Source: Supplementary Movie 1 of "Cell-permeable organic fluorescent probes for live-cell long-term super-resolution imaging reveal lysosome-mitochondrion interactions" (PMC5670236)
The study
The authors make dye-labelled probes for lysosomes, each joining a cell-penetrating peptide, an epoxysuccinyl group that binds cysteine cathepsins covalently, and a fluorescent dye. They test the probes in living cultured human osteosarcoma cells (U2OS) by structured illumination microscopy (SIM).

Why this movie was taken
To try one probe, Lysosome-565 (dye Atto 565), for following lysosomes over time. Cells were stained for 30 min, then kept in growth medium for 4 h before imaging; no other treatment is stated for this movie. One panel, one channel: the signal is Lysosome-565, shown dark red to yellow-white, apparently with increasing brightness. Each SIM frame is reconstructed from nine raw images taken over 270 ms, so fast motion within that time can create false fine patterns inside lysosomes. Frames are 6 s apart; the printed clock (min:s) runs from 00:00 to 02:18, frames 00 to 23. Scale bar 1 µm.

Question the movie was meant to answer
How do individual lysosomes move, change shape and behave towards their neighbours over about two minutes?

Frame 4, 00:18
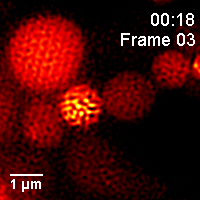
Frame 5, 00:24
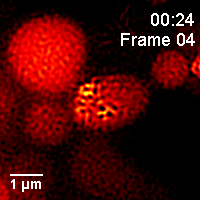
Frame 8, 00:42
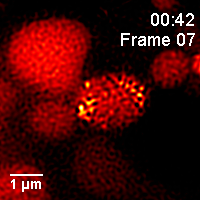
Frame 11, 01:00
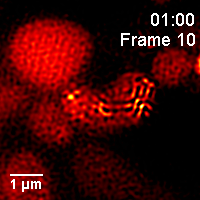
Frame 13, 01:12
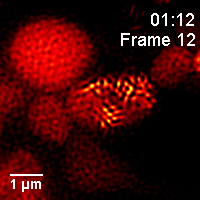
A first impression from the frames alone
The dumbbell's two lobes return roughly to the original partners' places, but with much more equal loads. Seen: at 01:06 the two lobes lie close to where the compact lysosome and dim neighbour sat before joining. Their very unequal loads have become similar diffuse signals plus bright patches in both, and the waist then refills within 6 s. Inference: the two membranes may keep separate attachments, so the body has a positional memory and can partly re-separate after mixing, like a near-completed kiss-and-run. Overlap alone would have to explain why the former dim side stays brighter. Chance pinching near the middle of a long body is a simpler alternative.

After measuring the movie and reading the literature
Fused lysosome briefly stretches back into two lobes
In one filmed event, two lysosomes fused and evened out their dye, and about 40 seconds later the joined body stretched for one or two frames into two similar lobes lying where the originals had been; whether anything holds it to those places is untested.

The tests that would decide whether the joined lysosome has a positional memory, namely membrane, microtubule or contact-site markers and repeated events, cannot be run here. This is one event in one movie.

Two neighbouring lysosomes, one small and bright and one larger and dim, join between 00:18 and 00:24. At 01:06 the joined body has two lobes, whose centres lie 0.10 and 0.15 µm from the partners' former centres, with landmark drift of about 0.06 µm or less. The waist then refills within one 6 s frame.

My first null test suggested that any frame would match as well. It was wrong: a fixed mask had set the body's left end. When the end is measured in each frame, the body shortens after joining and then extends again. Its length is 2.76 µm before joining, 2.72 and 2.74 µm in frames 11 and 12, and 1.92-2.51 µm in the other 16 of 18 fused frames. The best two-part cut matches the old places to 1.2 px in frame 12 and 3.5 px in frame 11, against 5.0-10.0 px in the other 16. So the return is real and specific to the dumbbell.

Three measurements limit what it means. The dye was already roughly even along the body by 00:30, so the dumbbell divides a mixed body. The lobes do not regain the partners' sizes: 1.17 and 1.46 µm become two of about 1.3-1.45 µm. The waist stays about 0.86-1.0 µm wide, so this is no nearly completed separation. The later scission is at 36-37 px along the axis, away from the old contact near 48-50, and gives very unequal daughters.

I favour fusion, mixing and transient re-elongation. If area and volume are conserved, a two-lobed body would be about as long as the original pair (inferred), and with the right end nearly fixed its lobes would fall near the old places. That explains position without anchors, but not what drives the stretch; retained attachments remain possible. Movie 2 shows reversible separation before fission, without a preceding fusion in view; out-of-plane connection is not excluded there.

The source paper reports fusion, shape change and splitting, but Fig. 1g skips 66 s. Supplementary Fig. 8 shows the notched body matching frame 11 in raw-data form, so the bent outline is not a reconstruction artefact, whereas the bright interior patterns may be. Kissing, hourglass profiles and retracting tubules are known.

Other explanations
1. Retained attachments or positional memory (about 15%). For: 1 of 18 fused frames matches the old places to 1.2 px rms, with length and left end restored. Against: lobe sizes are equal rather than original; the later scission is at t about 36-37, not the old contact at 48-50, and gives very unequal daughters. The deciding tests (membrane, microtubule or contact-site markers; repeated events) cannot be run here.

2. Nearly completed kiss-and-run (under 5%). Against: waist about 0.86-1.0 µm, contents mixed early.

3. Abortive first attempt at the later fission (about 20%, overlapping the best explanation as its driver). For: fission 66 s later; Movie 2 separates in projection, reconnects and then splits. Against: the later cut is elsewhere and unequal.

4. Overlap without fusion (about 4%). Against: lasting gain on the dim side, kept by the right body after scission.

5. SIM motion artefact creating the waist (about 3%). Against: it is in two consecutive frames, and the Supplementary Fig. 8 panel labelled 84 s, matching frame 11, shows the bent, notched outline in the SIMcheck raw-data image. Frame 12 itself is not shown there.

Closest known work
Nearest opened: PMC5670236, the same event; reports fusion, shape change and final split. Left as new: only the measured early evening of dye and the one-event transient return to two lobes at the old places.

PMC7254985 (passages opened): SIM of lysosome kiss-and-run, fusion and fission; the passages read give no re-lobing after mixing.

PMC5026700 (passages opened): tubules from endolysosomes often retract and some break off; same kind of reversible separation, but thin tubules, not a broad waist.

PMC8186482 (passages opened): 'hourglass' organelles with small pores and tethers in VAMP7+VAMP8 knockout cells; narrow pores by EM, unlike this wide waist.

PMC11498936 (passages opened): neck-width model, explosive and bridge fusion; necks relax or the smaller vesicle is absorbed, rather than a neck re-forming.

PMC5345728 (search opening only): re-formation through a membrane bridge.

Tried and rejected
Fixed-mask null test: rejected as faulty, because the mask set the left end; the corrected test reversed its conclusion. The corrected test still cuts the left end with a straight line and keeps some neighbour blur, so even frame 4 scores 0.9 px at best; its best cut is chosen in the same way for every frame. At a fixed midpoint cut frame 12 scores 5.0 px, still the lowest of the fused frames (others 7.2-13.3). Watershed lobes were contaminated by neighbours and replaced by masked fits. Waist position from summed signal was unstable (t = 50-58), so no exact waist site is claimed. Narrowest-width hits at t about 17-19 were mask edges. Movies 3 and 5 were not opened.

